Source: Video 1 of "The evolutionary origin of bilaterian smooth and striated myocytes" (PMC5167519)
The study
The authors characterise the muscles of the marine annelid worm Platynereis dumerilii (ultrastructure, gene expression, contraction and nervous control) in order to compare its muscle cell types with those of other animals.

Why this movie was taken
It belongs to the live imaging used to measure muscle contraction speed, from fibre length before and after a contraction and its duration. This movie concerns the somatic (body) muscles. It shows one untreated larva, 3 days post-fertilization, injected at the zygote stage with mRNA encoding the calcium sensor GCaMP6s (brighter when calcium rises), used here to label the musculature. The larva is mounted in 3% low-melting-point agarose between slide and cover slip and imaged by confocal microscopy. Dorsal view, anterior up. Left: GCaMP6s fluorescence alone, displayed in grey. Right: the same fluorescence in red over transmitted light. Frames are 0.436 s apart, 21 frames (about 9 s in all). No clock or scale bar is shown.

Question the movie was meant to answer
Do somatic muscles change length or fluorescence during the recording, and if so where, when and how fast?

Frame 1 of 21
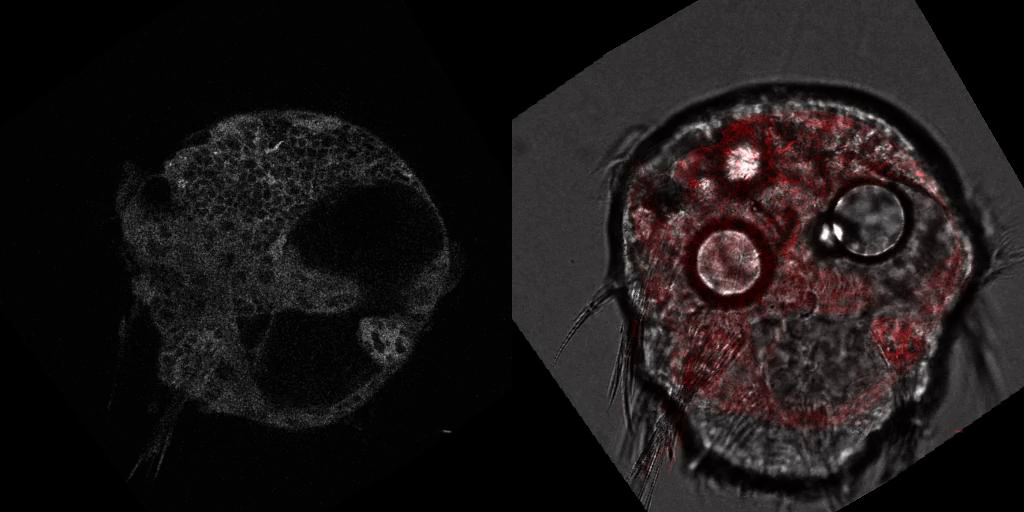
This is the body-wall motor system of a three-day Platynereis larva. Striated somatic fibres, including longitudinal, oblique and parapodial muscles, bend the trunk and move the chaetae against a soft, yolk-filled body. In striated muscle generally, motor neuron input depolarises the fibre, cytosolic calcium rises, and calcium-dependent regulation of the thin filaments lets myosin shorten the sarcomeres; pumping calcium back out relaxes it. The recording asks whether fibres shorten or brighten, and how fast. At 0.436 s per frame, a quick twitch may span only a frame or two.

Because the injected mRNA is inherited by most cells, GCaMP6s is not muscle-specific. It fills the cytoplasm of the small anterior cells around dark, probably nuclear, centres, giving a honeycomb. The large dark territories are probably yolk-rich macromeres, and the refractile spheres in transmitted light are probably their lipid droplets. Chaetae emerge posterolaterally, and the labelled cluster with dark holes on the opposite side is probably a chaetal sac cut across. A labelled band along the posterior margin of the yolk may include muscle.

Signal is low, and no long fibre stands out, which fits a largely quiescent musculature. The short bright streak in the head could be an active fibre or another cell process. One frame cannot show whether the compact trunk is relaxed or already partly contracted.

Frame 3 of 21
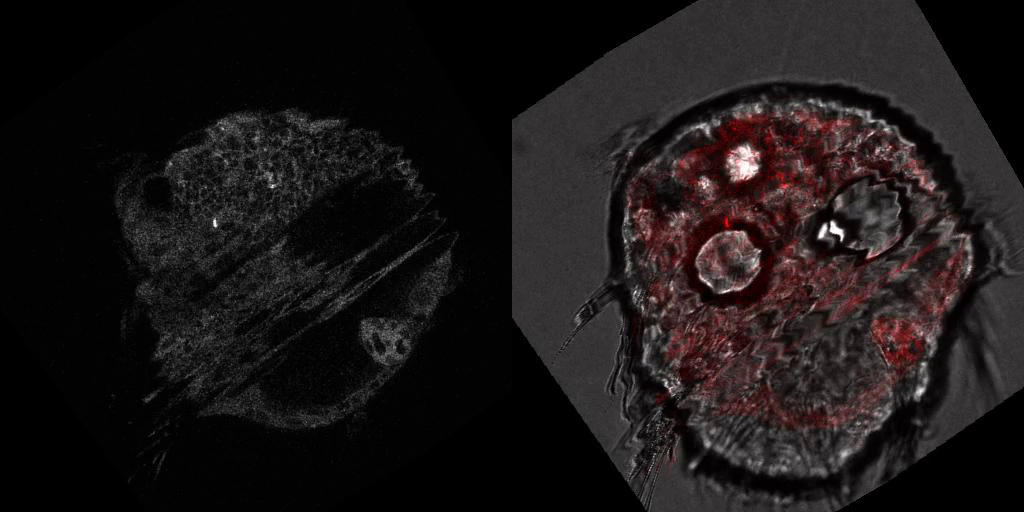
The larva has stayed still through frame 2, then is jerked abruptly within frame 3, perhaps by a somatic muscle twitch, although this frame alone does not report the cause. The confocal builds each image line by line, so several displacements within one 0.436 s frame turn the yolk margin, a lipid droplet, the lateral head edge and the chaetae into sawteeth. The long streaks across the trunk are therefore sheared tissue, not newly lit fibres. The chaetal sac and posterior margin keep their resting positions; the teeth are coarsest just ahead of them and fade toward the head. If the scan ran from hind end to head, this pattern is one sudden kick followed by a dying oscillation. The teeth recur tens of times per second, too fast for separate muscle twitches, so elastic ringing of the body or mount probably makes them.

No broad GCaMP6s rise accompanies the jerk, although this slow sensor could lag behind the first calcium release. The new small spot in the anterior tissue is too isolated to call muscle activation. The head streak is lost in this frame, while the spot slightly behind it was already there before the jerk, so neither reports a newly active fibre. Fibre shortening cannot yet be measured.

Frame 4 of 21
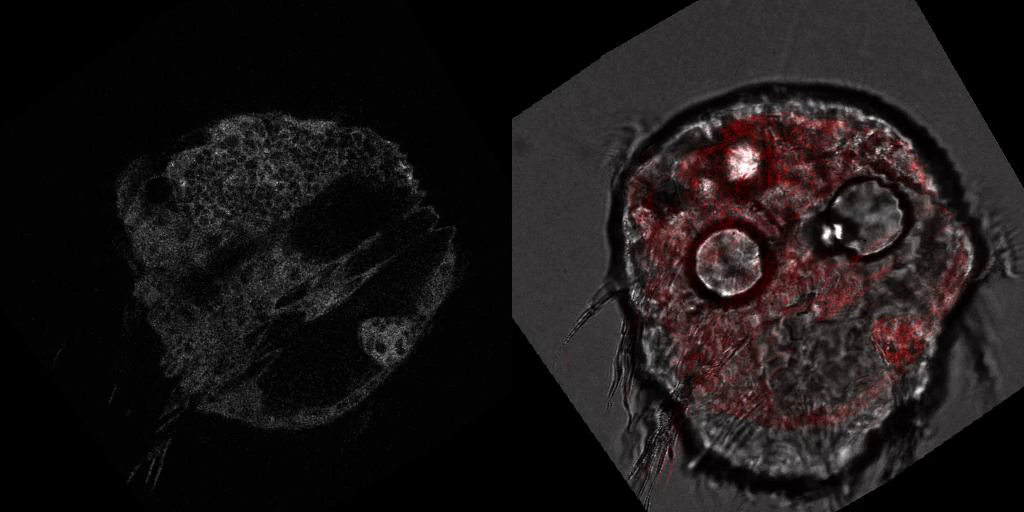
The larva is at rest again when this frame begins and is then kicked a second time, more weakly than before. The hind trunk, posterior margin and chaetal sac are nearly back in their resting places, which would hardly be so if the first movement had simply continued. Ahead of them the mid-trunk strip between the dark yolk territories and the nearby lateral edge again show coarse teeth, and these fade toward the head into small ripples on the lateral droplet. Each jerk therefore lasts well under a second and leaves little net displacement. A brief muscle twitch with elastic recoil of the turgid, yolk-filled body and agarose would explain this; a repeated knock to the mount would look similar.

The chaetae are again resolved as separate bristles, with no clear protraction or retraction.

GCaMP6s shows no delayed rise along any fibre, so a sustained, body-wide calcium increase is unlikely; a brief or local one could be missed in this dim signal. The isolated anterior spot of the last frame has gone, so it was a one-frame event, while the older head spot remains at about its resting brightness.

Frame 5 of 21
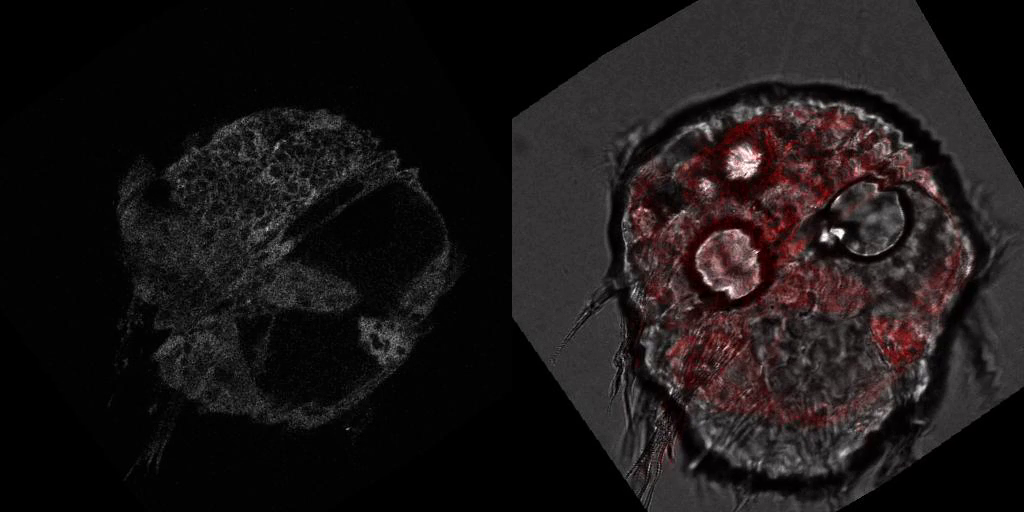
The larva is jerked a third time, about half a second after the second kick, so these are separate, repeated events rather than one long shake. The hind trunk, the chaetal sac and the mid-trunk wedge between the yolk territories are back in their resting places; the sharp onset of teeth now lies farther forward, at the posterior rim of the medial lipid droplet and the lateral head edge, and again fades toward the head. The change in place reflects when in the scan the kick came, not which muscles acted. Repeated twitches of somatic muscle could produce such a series, as could repeated knocks.

The body itself has not lastingly deformed. Outside the sheared belt its tissue matches the resting larva: labelled tissue overlies the medial droplet as before the jerks, and the fine parallel lines at the base of the posterolateral chaetae, probably shafts in their sac, are seen clearly again.

Narrow oblique strands now border the anterior yolk. They could be muscle fibres, but they run parallel to the motion streaks. Their appearance therefore shows neither shortening nor a calcium rise. The short bright streak in the head is back in its original place.

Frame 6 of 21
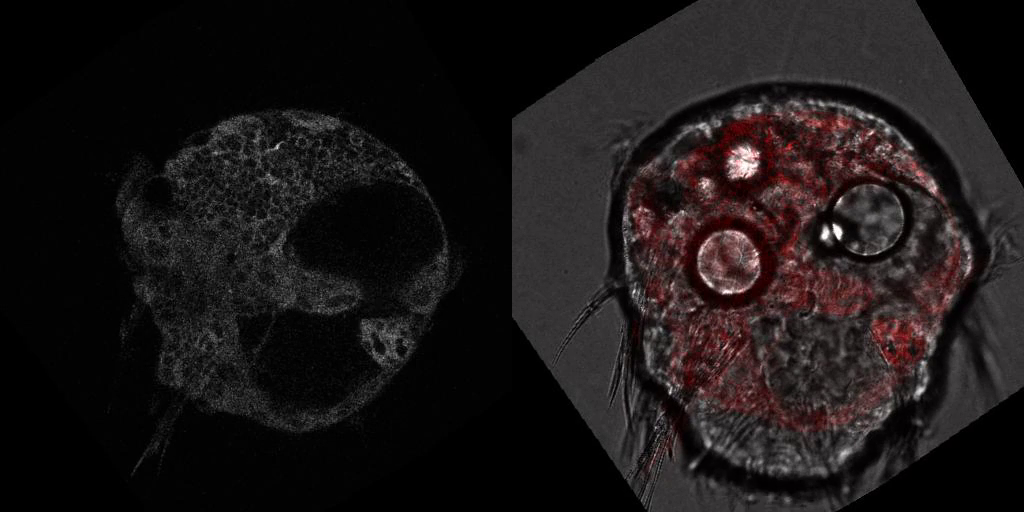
The larva is still again, and the body has sprung back almost exactly to its earlier shape within about one frame interval. Both lipid droplets are round and unmoved, the lateral head edge is smooth, and the honeycomb of anterior cells is sharp, showing the same cells as before the jerks, so no net movement or depth change remains. Relaxing fibres plus recoil of the yolk-filled body and agarose could explain this, as could a damped vibration.

The oblique strands beside the anterior yolk have disappeared and its boundary is rounded again, so they were probably sheared tissue rather than muscle fibres. In contrast, the fine parallel lines at the base of the posterolateral chaetae persist in the still tissue, and are probably chaetal shafts inside their sac. The opposite sac shows dark holes, consistent with chaetae cut across.

GCaMP6s shows no general rise after the movement. The short bright streak in the head has the same place and brightness as before the jerks. It is therefore an anchored structure that movement blurs or carries out of focus, not a transient, though not necessarily muscle.

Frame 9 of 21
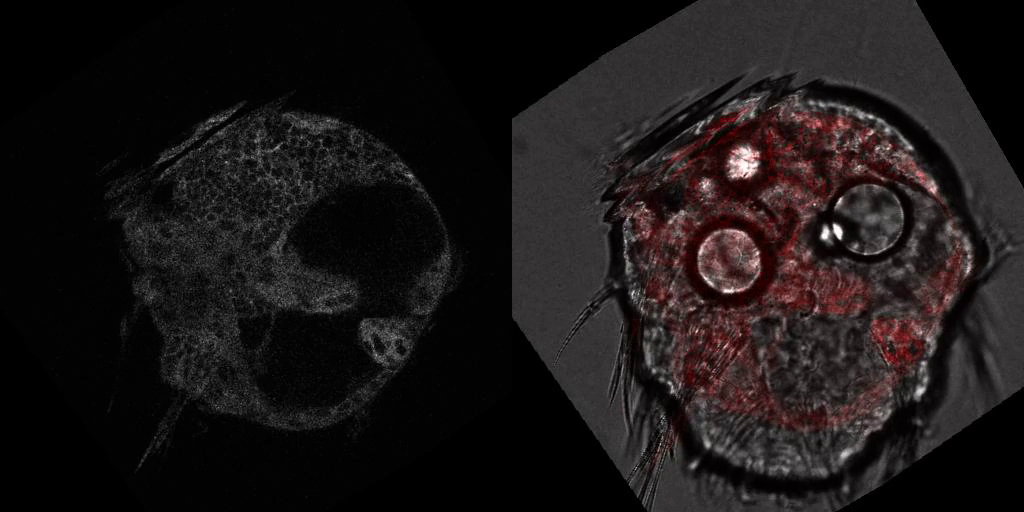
The larva rests through frame 7, but in frame 8 its appendage muscles probably make a first small, one-sided movement: the posterolateral chaetae with their sac, the adjacent flank and the medial droplet shift slightly and largely return by frame 9, while the opposite side stays still. A vibration of the mount would move both sides, so this twitch is most likely muscular. GCaMP6s shows no rise with it; the active fibres may lie outside the section.

Near one end of the frame 9 scan, the whole larva then jerks. Only the anterolateral head margin is sheared into several teeth, while the droplets and nearby anterior cells keep their shape. This does not localise the contraction to the head: the torn strip runs along the scan direction, so it records a brief moment when the whole body moved. The displacement is larger than in the earlier jerks and grows toward the edge of the scan, as expected if a strong contraction is just starting and the head is scanned last, although a knock to the mount remains possible.

GCaMP6s shows no rise along a fibre before or during the jerk. The head streak persists through the rest, supporting an anchored structure, but is fainter now. Fibre shortening remains unmeasurable.

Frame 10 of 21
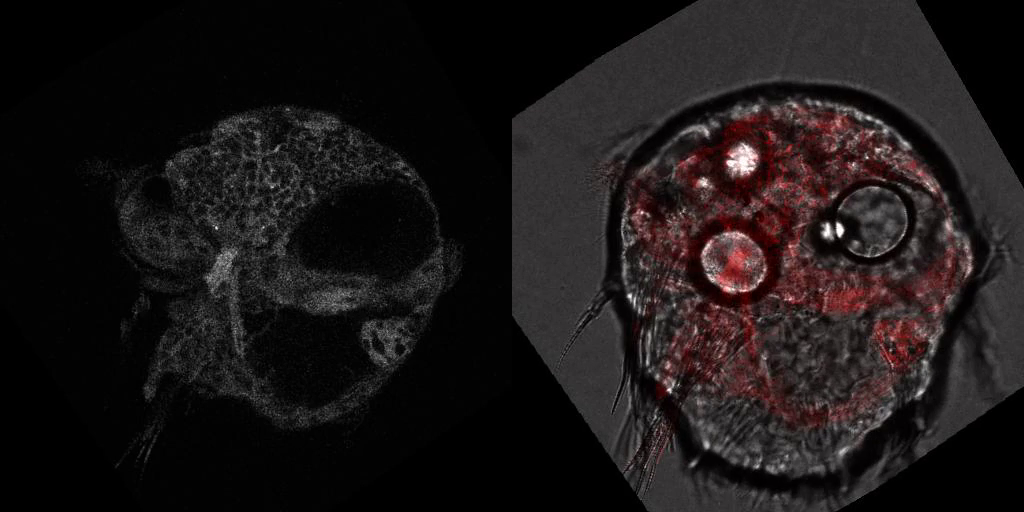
The trunk muscles on the chaeta-bearing side now probably enter a sustained contraction, and for the first time GCaMP6s lights up a plausible muscle. A bright patch appears beneath the medial droplet, at more than twice its resting level, with a narrow, smooth band running posteriorly from it along the yolk edge, as expected of a longitudinal or oblique fibre bundle. In other Platynereis larvae of this age held under a coverslip, individual muscle groups also contract spontaneously with a GCaMP6s rise (PMC9876572). The mid-trunk strip between the yolk territories also brightens, while the anterior honeycomb and the opposite chaetal sac keep their brightness, so the rise is local.

The body wall on that side folds into rounded lobes separated by dark clefts, the posterior yolk margin beside the band starts to move forward, and chaetae now lie across the lateral trunk, perhaps swung inward by parapodial muscles. The droplets shift only slightly. With few sawteeth, the tissue seems to be held in this posture through much of the scan.

Calcium entering shortening fibres would explain both signal and folding. However, different anterior cells have come into view, so the contraction has also shifted the optical section and may have carried brighter tissue into it. The band has no traceable resting counterpart, so its shortening cannot yet be measured.

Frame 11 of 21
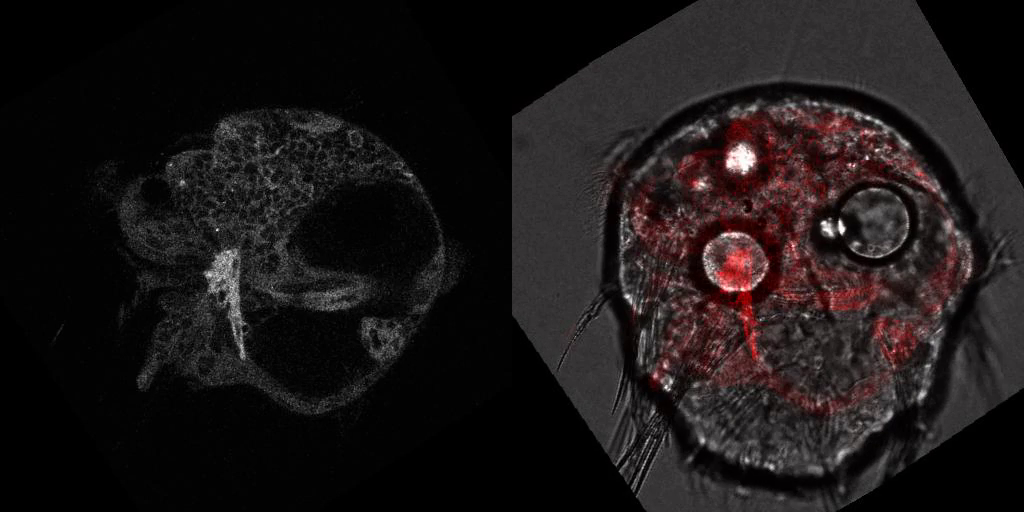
The muscle bundle beside the yolk is now probably strongly activated. GCaMP6s climbs well above its frame 10 level along both the patch beneath the medial droplet and the tapered band running posteriorly from it, which resolves into smooth, closely packed strands. The anterior honeycomb stays dim and its pattern is returning toward the resting one, so the optical section is moving back while the bundle keeps brightening. A calcium rise therefore explains the signal better than tissue moving into the section. A rise over about two frames also suits this slow sensor, so calcium release may have begun earlier.

The trunk is still shortening on this side: the flank stays folded, and the posterior yolk margin beside the band moves forward even more than in the previous frame. The bright part of the bundle is about as long as before, so its visible ends probably do not mark its full length; the dim posterior part in frame 10 may have hidden the rest.

The mid-trunk strip separates into fine, roughly transverse strands, probably fibres, but does not brighten further; its frame 10 rise may have been partly a section effect.

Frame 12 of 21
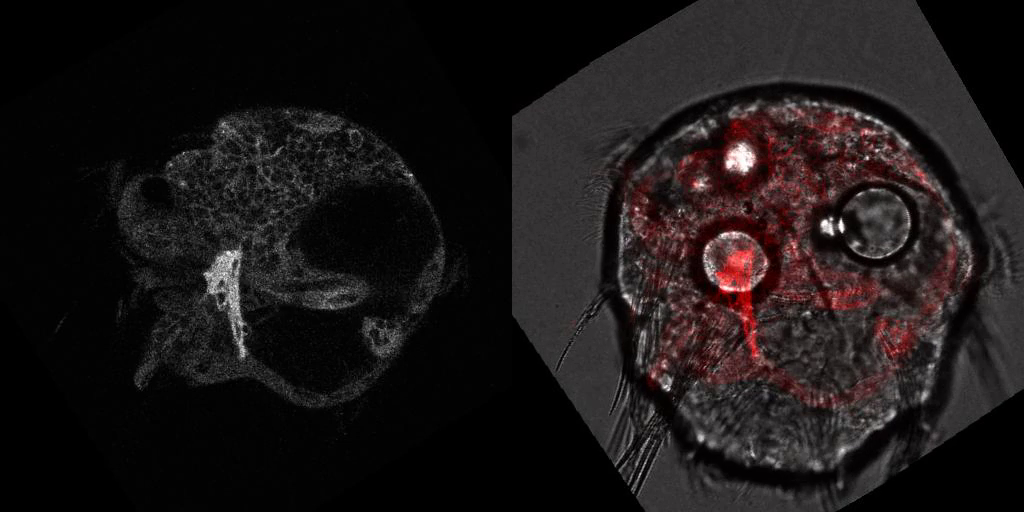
The muscle bundle beside the yolk is holding its contraction, with calcium apparently still high. GCaMP6s stays at least as bright as in frame 11 along the patch and its posterior band, so this is no longer a one-frame flash. Small dark gaps now separate the strands, probably spaces between fibres or nuclei. The slow sensor may outlast the calcium, so a bright fibre is not proof of continuing release.

The bundle's visible ends barely move, so it is either near its shortest length or pulling almost isometrically against the turgid yolk. The trunk still shortens slightly: the posterior yolk margin and hind body edge creep forward, more slowly than the initial folding, and the flank lobes remain. Other muscles, out of the section or too dim to see, probably contribute.

On the opposite side, the chaetal sac narrows and chaetal shafts become clearer behind it, consistent with parapodial repositioning or a small tilt, but without an obvious calcium rise there.

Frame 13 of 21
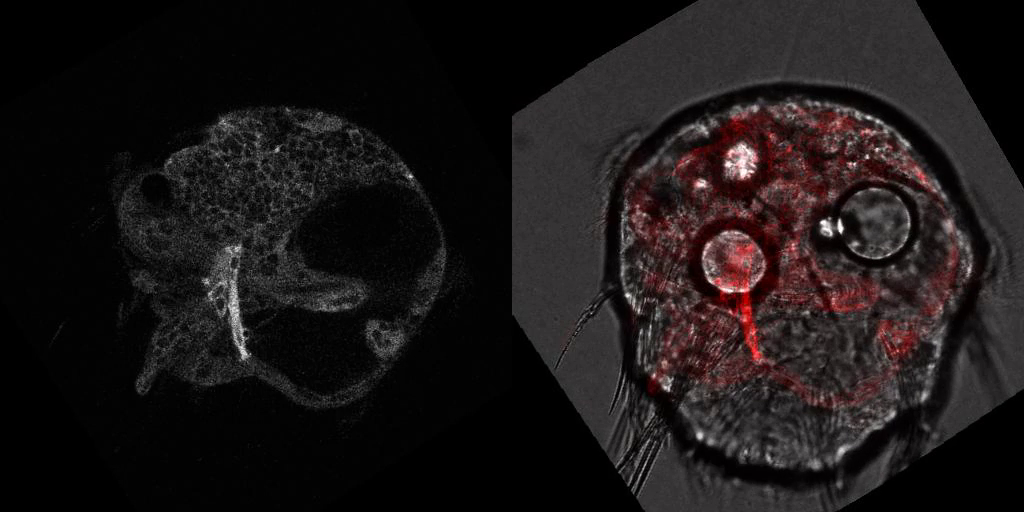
The muscle bundle beside the yolk no longer behaves as one unit: calcium is probably already falling in some fibres while others are at their peak. GCaMP6s in the broad patch beneath the medial droplet loses about half of its rise, most clearly on the lateral side, whereas the posterior band, now a narrow, nearly continuous strand, brightens further to its highest level so far. Calcium being pumped back out of some fibres before others would give this uneven change. However, the refractile bodies in the head change texture and the anterior cells move closer to their resting pattern, so a depth shift may be carrying part of the patch out of the section.

The trunk has not yet re-extended: the flank lobes stay folded, and the posterior yolk margin stops creeping forward and holds. The head and droplets slip back only slightly toward rest, a first hint that the load is easing. The strand looks slightly longer than in frame 12, but by too little to call lengthening. Lateral to it, small outlines with dark centres are now visible, perhaps muscle cell bodies around nuclei. The anterior honeycomb is sharp throughout, so this is a steady hold rather than another twitch.

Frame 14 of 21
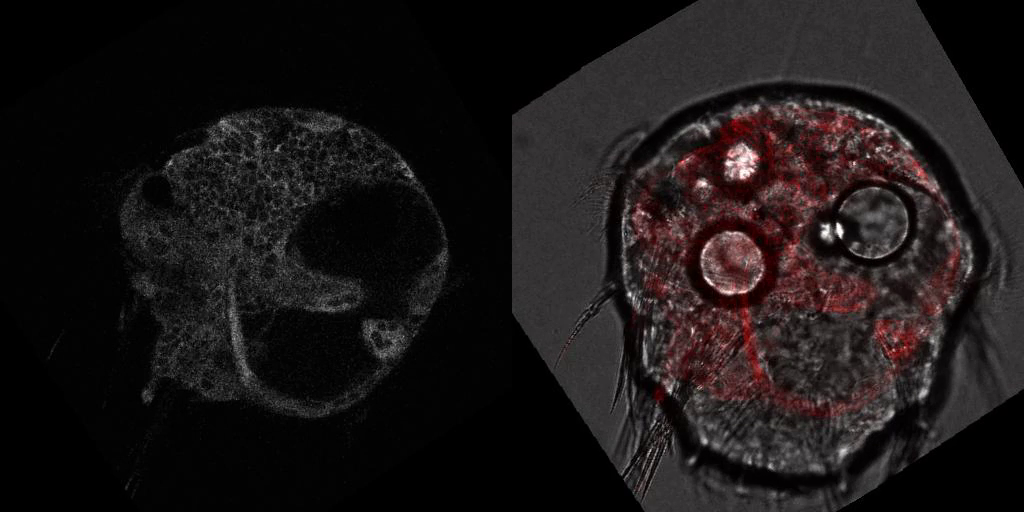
The muscle bundle beside the yolk is now probably relaxing, and the trunk re-extends for the first time since the contraction began. GCaMP6s drops sharply within one frame: the patch beneath the medial droplet falls almost to background, and the band becomes a dimmer, smooth strand that keeps about 40% of its rise. Calcium removal would end crossbridge cycling and let the pressurised yolk and stretched body wall pull the fibres out again.

The shape supports this. The strand's visible part behind the droplet is longer and runs smoothly into the posterior yolk margin. Beside the strand, that margin moves back by more than half of its total forward travel, and the hind body edge follows slightly. The flank folds soften, though the chaetae barely swing.

The anterior cells are close to their resting pattern, so the optical section has nearly returned and the strand's remaining signal is above its own resting level. The steeper loss in the patch may still include fibres leaving the section. The strand's posterior tip moves back with the yolk margin, so it lengthens, but its dim anterior end allows no firm length measurement.

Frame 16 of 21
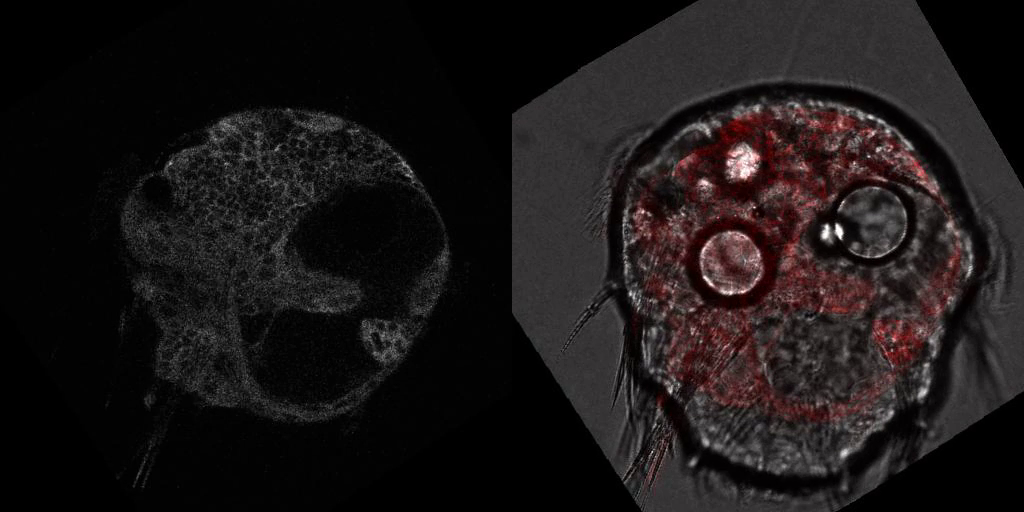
The muscle bundle beside the yolk is finishing its relaxation, with calcium apparently returning toward rest. GCaMP6s fades stepwise along the strand, still distinct in frame 15 but only a faint line against neighbouring tissue by frame 16. Since its peak in frame 13, the strand has lost half or more of its remaining rise in every frame, a half-time of roughly 0.35 s, as one continuous decay would give. The strand hardly shifts, and the droplets and anterior honeycomb stay in register, so this fall is better explained by calcium being pumped out and the sensor releasing it than by the fibre leaving the section.

Re-extension also slows. The first step returned more than half of the posterior yolk margin's travel; these two frames bring it to about four fifths, while the flank outline and chaetae adjust only slightly. Calcium and length thus return on similar time scales, and the body is not quite back at its starting shape. From first brightening to near-background, the episode lasts about 2.6 s, much longer than the earlier jerks.

The nearly invisible resting strand probably explains why no counterpart was traceable before activation, and why its shortening remains hard to measure.

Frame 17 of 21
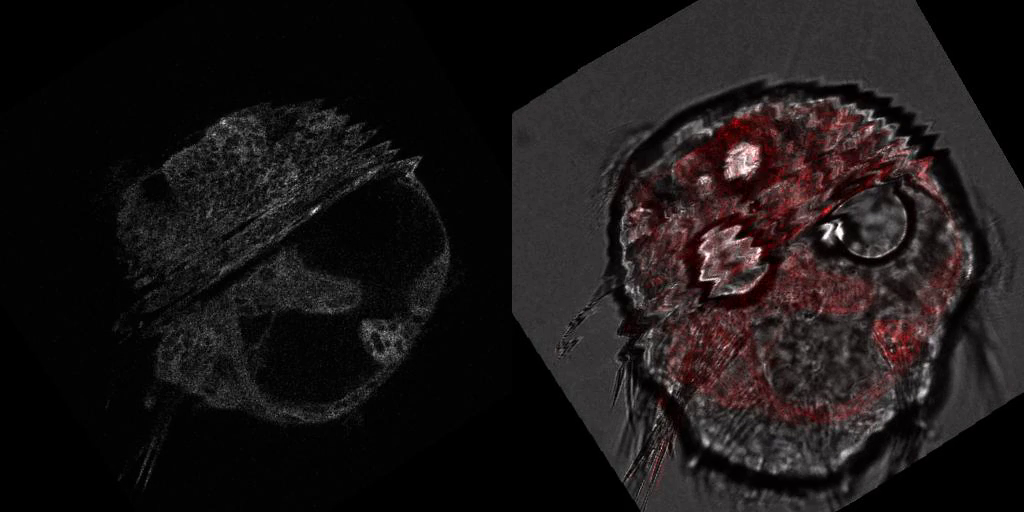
The larva is jerked again within a frame of its long contraction ending, by one sudden kick followed by ringing. The whole anterior half is sheared, with repeated teeth on the head margin and medial droplet. The posterior trunk, the lower yolk margin and the opposite chaetal sac stay smooth and in place. The sharp break between them follows the scan direction, so it marks a moment about half-way through the scan rather than a boundary between active and inactive muscles. The teeth are largest beside the break and die away toward the head, as expected if the scan ran from hind end to head and the kick came mid-scan.

The teeth are evenly spaced at about 80 displacements per second for some ten cycles, and the droplet and both body margins swing in phase. No muscle twitches that fast, and local fibres would deform the body rather than move it as a whole, so this is elastic ringing, probably of the mount. A somatic twitch could have supplied the kick, but so could a knock.

GCaMP6s does not brighten again along the bundle behind the medial droplet, and the flank does not refold. The bright speck beside the lateral droplet lies in sheared tissue, so it is not evidence of calcium entry. A similar jerk preceded the long contraction; whether this one does too remains open.

